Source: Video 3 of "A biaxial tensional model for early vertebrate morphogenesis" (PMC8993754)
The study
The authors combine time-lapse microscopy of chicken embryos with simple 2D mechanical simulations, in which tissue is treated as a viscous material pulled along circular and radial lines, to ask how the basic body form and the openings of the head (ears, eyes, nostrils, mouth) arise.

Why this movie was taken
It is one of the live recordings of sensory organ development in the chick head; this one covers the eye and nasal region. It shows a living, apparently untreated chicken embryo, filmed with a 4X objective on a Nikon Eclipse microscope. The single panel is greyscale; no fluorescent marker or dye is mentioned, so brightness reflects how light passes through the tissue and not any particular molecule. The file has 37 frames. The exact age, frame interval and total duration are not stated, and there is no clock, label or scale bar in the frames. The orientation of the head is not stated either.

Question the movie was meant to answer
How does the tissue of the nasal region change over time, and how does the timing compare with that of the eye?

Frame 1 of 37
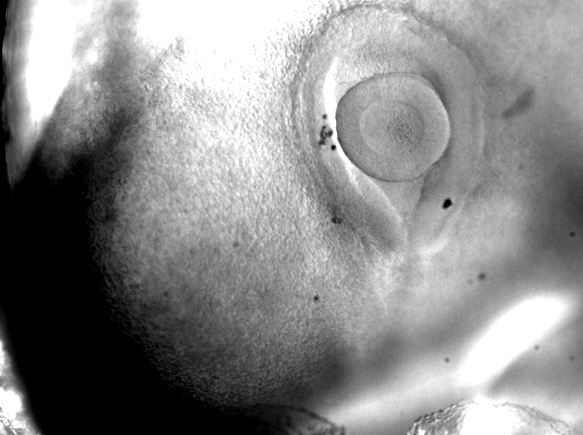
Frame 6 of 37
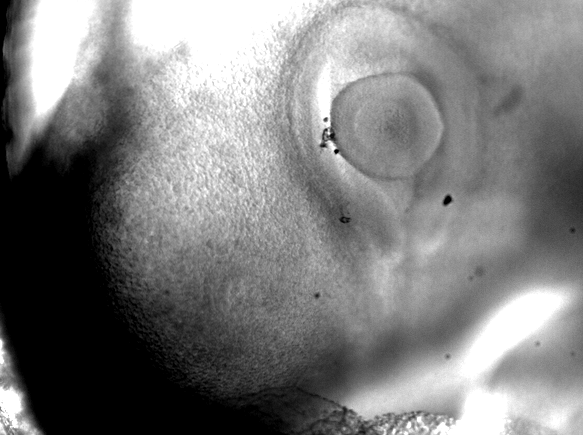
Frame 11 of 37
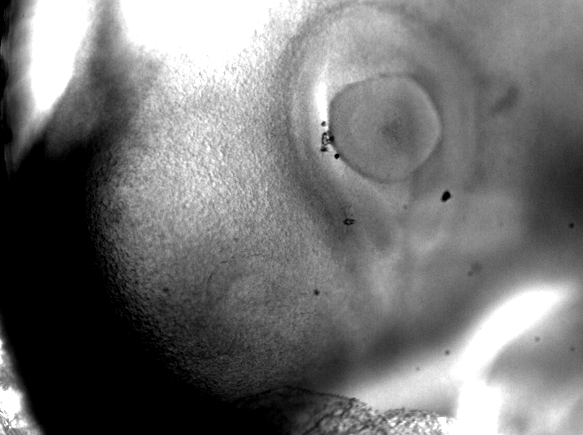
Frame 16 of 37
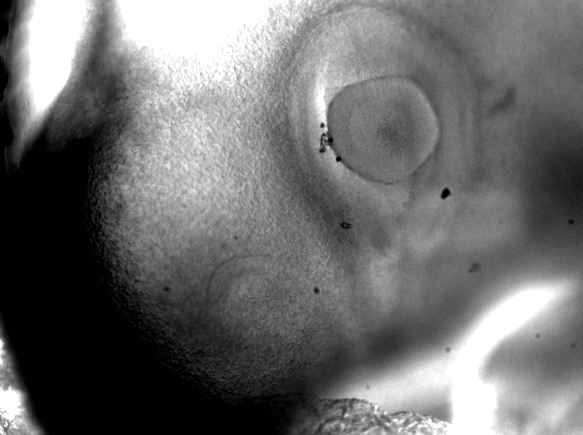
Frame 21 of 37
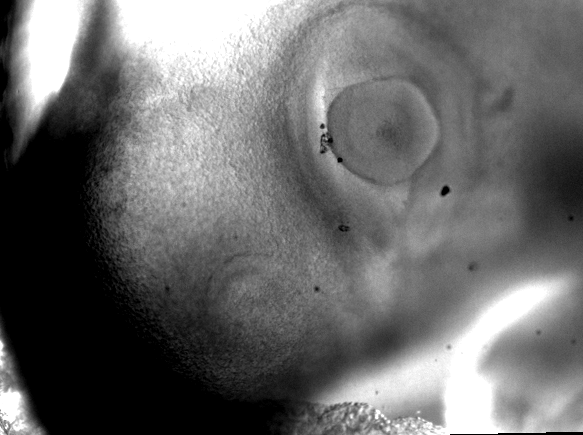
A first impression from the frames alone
Nose and eye draw together before the nasal border is distinct, then stop without springing back. Seen: the facial ectoderm shifts toward the eye almost as one block while the lens moves the other way. Earlier notes put the lens-to-placode shortening at about 7%, mostly by frame 11 and mostly in the strip beside the cup. The placode itself keeps nearly the same length. The curved border becomes distinct as the approach slows. Known: contraction between nose and eye before nostril ridge formation has been described in chick (PMC9674774). Inference: a localised contractile or yielding strip may act before the placode bends, so the placode could be shaped within a field that has already tightened. A slow head roll that foreshortens the slope is the main rival.

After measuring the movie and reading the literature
Nose and eye draw closer, then hold
In one living chick head, the patch that will form the nostril came about 7% closer to the lens in the image while its border was sharpening and did not move back, but the shortening ran along the whole facial flank of the eye, and tissue tilting in depth could account for much of it.

What cannot be tested comes first. This is one embryo, seen in two dimensions, with no depth data, force measurement, myosin signal or frame interval. Contraction, and any shaping of the placode by it, remain inference. The other movies opened (0 of 3) do not resolve nose and eye together.

What is seen is that the patch forming the nostril and the lens come closer. Their distance falls to 0.939 by frame 11 and 0.928 by frame 16, and is still 0.923 at frame 37. New patches give the same, with 0.09 px of rebound. Dust spacing stays constant to 0.2% for the long pairs, and a synthetic shift is recovered. The hold is less simple than it sounds: strip-lens lengthens by 1.5 px late, near tracking error, while placode-strip goes on shortening.

The border does not wait for the approach to end. Its arc is faint by frames 5-7 and reaches half contrast near frames 8-9, when about 70% of the approach is done. Placode focus also improves in that period, so some sharpening is optical, but the arc survives the focus change at 14-15.

The shortening is uneven but not confined to a nose-eye strip. The strip loses 12-13%, the far face 5%, the placode about 1% along the line and 6-7% across it. Round the cup, 11 sectors could be measured and 8 gave stable values; all 8 shorten, 6 of them by about 10% or more. Four of these are contiguous on the facial flank, reaching well above the nose. Ventral sectors are weak.

Tilt remains the main caution. The eye blurs as face and placode sharpen, and facial-flank strain is nearly uniaxial, as foreshortening would give. My earlier argument that two-way compression excludes roll depends on patch position and is weakened. Shortening on both flanks and the perpendicular placode axis still disfavour roll as the only cause. The approach is fastest at frame 1 and decays much as brightness does, so settling after mounting is open too.

The source paper uses the movie only for the order eye, then nare; the figures opened do not measure this movement. PMC9674774, by the same lead author, reports nose-eye contraction before nare opening in ten of ten embryos, followed by relaxation. So the core is known. What is left is modest: no placode-lens relaxation, extension along the facial flank, narrowing of the placode, and evidence of depth movement, in one embryo.

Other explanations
Not exclusive, so these do not sum to one.
1. Local nose-eye contraction as in PMC9674774, about 30% as main driver. For: strongest strain near the nose-eye interval, axis on that line; same tissue and lab. Against: 3 sectors up to 216 deg, away from the nose line, shorten as much as the 144 deg sector; the sector at 120 deg only 6%; no sharp relaxation of the placode-lens distance.
2. Rigid head roll alone, about 15%; as contributor, likely. For: focus exchange; near-uniaxial strain on the facial flank. Against: same sign on both flanks (but temporal side is out of focus), perpendicular axis in the placode.
3. Settling after mounting, about 35% as contributor. For: approach is fastest at frame 1 and decays over about 7 frames, brightness over about 9; lens and face also shrink. Against: dust drift does not fit the same decay; strain uneven. No frames before the start, so untestable.
4. Magnification, drift or noise, under 3%: dust scale, synthetic and closure controls passed.

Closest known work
PMC9674774 (opened), nearest, same lead author: contraction between presumptive nare and eye in 10 of 10 chick embryos; 'entire presumptive nose territory is dragged towards the eye' in the eye's frame; contraction precedes nare invagination; then a sharp relaxation. Same: block-like approach, timing, compression toward the eye. Left as new, in one embryo: placode-lens distance does not relax; similar shortening along the upper facial flank of the cup; placode narrows across the line; focus exchange showing a depth component. Its relaxation was measured between two points near the nose sector, not nose to lens, so the contrast is not like for like; the slight strip-lens rebound here may even agree with it. Its videos and figures were not viewed.
PMC5561127 (opened, passages), zebrafish: passive displacement of olfactory placode cells; eye evagination only proposed as a force. Different species and tissue.
PMC13478634 (opened, passages), zebrafish orifice: ring tension by laser cut; no nose-eye approach.
PMC4784948 (opening of abstract only): placode invagination by suprabasal contraction in other organs.

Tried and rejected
A full ring of compression round the eye: rejected; 4 of 15 sectors lie outside the image, 3 of 11 disagree between step sizes and the ventral ones are weak. The claim is narrowed to the facial flank. 'Two negative principal strains exclude roll': weakened, because it depends on patch position. Temporal patch of checks: along-line strain flips sign with 3-frame steps, so not used; two nearby sectors agree in a check but are out of focus. Dust tracking in a check was mis-centred by about 10 px and discarded; a check stopped on an error and was redone in a check. Lens outline fit unstable. Strain patches of a check redefined. Magnification change rejected.

